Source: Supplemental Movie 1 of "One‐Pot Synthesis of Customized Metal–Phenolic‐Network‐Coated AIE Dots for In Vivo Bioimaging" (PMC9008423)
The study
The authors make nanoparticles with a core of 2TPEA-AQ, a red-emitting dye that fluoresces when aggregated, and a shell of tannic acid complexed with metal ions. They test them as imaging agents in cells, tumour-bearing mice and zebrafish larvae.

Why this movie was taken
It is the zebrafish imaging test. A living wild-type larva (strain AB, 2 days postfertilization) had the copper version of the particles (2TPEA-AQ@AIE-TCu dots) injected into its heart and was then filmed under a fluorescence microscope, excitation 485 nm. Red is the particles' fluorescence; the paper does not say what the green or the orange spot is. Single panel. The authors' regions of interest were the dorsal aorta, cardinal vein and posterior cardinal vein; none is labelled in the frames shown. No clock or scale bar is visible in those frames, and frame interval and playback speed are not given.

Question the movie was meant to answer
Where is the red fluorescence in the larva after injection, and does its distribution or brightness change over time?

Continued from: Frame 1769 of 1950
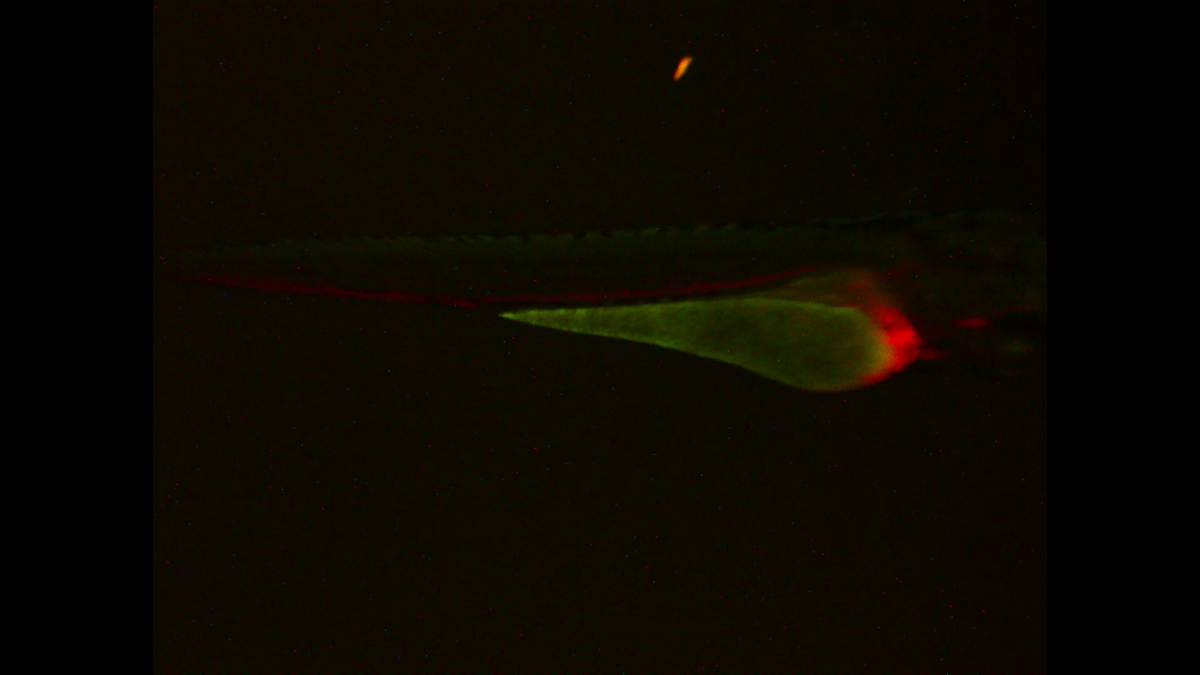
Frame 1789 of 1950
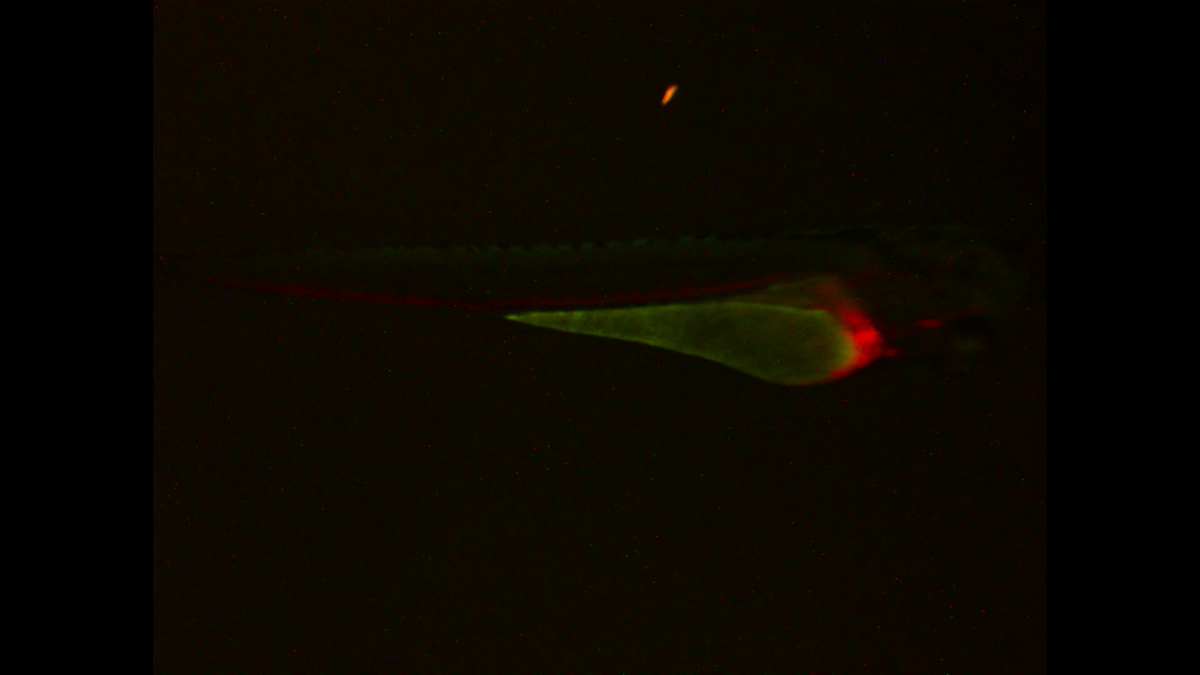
The dots have not visibly redistributed. The crescent at the yolk front, the compact spot and the forked projection keep their arrangement as the larva shrinks together with falling magnification, and the posterior cardinal vein stays traceable.

The head now enters view more fully. Its dark rounded structure shows a paler centre, supporting its identification as the eye, with retinal pigment around the lens. The brain region above and behind it shows no branching dot-filled vessels and no haze, apart from the thin line running from the spot over the eye. The arch arteries supply the head with the same blood as the aorta, so this fits a low arterial level, although fine vessels could be missed at this scale.

The compact spot lies behind the eye, near its upper edge, whereas the heart should lie lower. Its link to the thin line and its unchanged place since the start favour a head vessel, or dots lodged in one, over the heart. The forked projection is better placed for the heart inflow, but no beating is resolved.

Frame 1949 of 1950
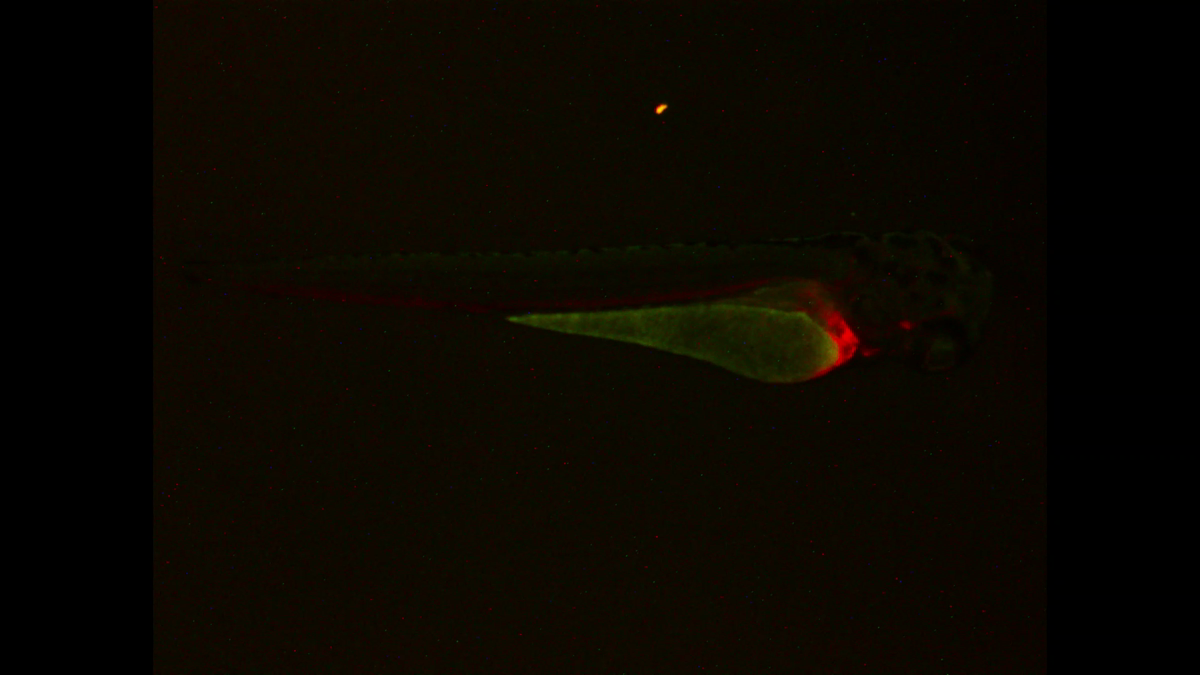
The larva ends with its dots mainly along the venous return route and at the front of the yolk, not spread through its tissues. Once the magnification settles early in this interval, the crescent, the spot behind the eye, the forked projection and the posterior cardinal vein keep their positions and brightness. Any remaining movement, clearance or uptake is too slow to see here. The crescent's dark gaps return in the same places as the view sharpens, supporting light-blocking melanophores over dispersal or mixing.

The whole larva is now visible. A faint line continues into the tail, probably the caudal vein, without bright clusters. In other zebrafish studies this vein's scavenger endothelium captures nanoparticles strongly (PMC9665412), so a bright tail would be expected if capture dominated, but low magnification could hide it. The thin dot-bearing line over the eye remains. Dark patches over the brain are probably melanophores, and no branching dot-filled vessels appear between them.

Slow venous return fits the earlier moving marks and advancing venous edge. Retention at the vein wall may add to it, and injection leakage may explain part of the crescent.

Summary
The larva's blood carries the dots tailward in the dorsal aorta and back headward in the cardinal veins. Times are given as frames because the frame interval is unknown. At frame 1, dots injected into the heart fill two probable heart lobes, a bright pool at the yolk front and the probable aorta, while the vein is clearly labelled only near the tail. From about frame 300, dot-poor marks can be followed drifting tailward along the aorta, so flow is visible and apparently sluggish. From about frames 200 to 1090, the edge of dot-bearing blood advances headward along the posterior cardinal vein, past the yolk extension's tip to the intersegmental veins. Aortic marks move at about half their earlier pace by frames 1165–1385. By frame 1589 the vein is a nearly continuous band, the tail stretch has begun to dim, and the aorta and intersegmental vessels have faded. After frame 1673, falling magnification shows the yolk-front store still present but the heart lobes no longer evident. Slow venous filling explains most of this shift; uptake at the vein wall may add to it but is not shown. A heartbeat rhythm is never resolved.

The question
The movie largely answers the question. Fluorescence is first in the probable heart, yolk-front pool, aorta and intersegmental vessels (frames 1–93), then increasingly in the posterior cardinal vein (353–1589). From its best-focused peak, aortic signal above background falls by roughly two thirds, while the vein becomes brighter than the aorta ever was. Frames 1 and 1741, sharp and within about 8% of the same magnification, show the shift well. No spread into trunk muscle is evident. Vessel names are inferred from anatomy, and changing magnification prevents reliable comparison of total brightness between views. Speed in real units, uptake by cells, and how much of the pool is injection leakage remain unanswered.

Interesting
1. Flow is slow enough to see: isolated marks drift in opposite directions in aorta and vein and slow later. Normal peak aortic speed at 2 days is about 2.5 mm/s, and the anaesthetic tricaine lowers it (PMC1955438). Injection injury or anaesthesia could cause sluggish flow. Confidence is high for direction, moderate for sluggishness because playback speed is unknown. Timed high-speed imaging of heart and blood cells, with sham-injected controls, would test it.

2. The vein fills in order from the tail, with streams from intersegmental veins running beside the tail stream. This favours transport over uniform wall capture, with fairly high confidence. Scavenger endothelium can still contribute, since stabilin-2 mediates nanoparticle capture in the caudal vein (PMC9665412). Imaging after washout, with endothelial reporters and stabilin-2 mutants, would separate lumen from wall.

3. The yolk-front store and a spot behind the eye persist from start to end, while the two lobes seen ahead of the yolk at frame 1 are gone by frame 1741. Dots may have left the heart chambers while slow venous blood, trapped dots or leakage kept the store bright. Confidence is low on which. Optical sectioning with heart and vessel reporters, plus injection at another site, would separate these.

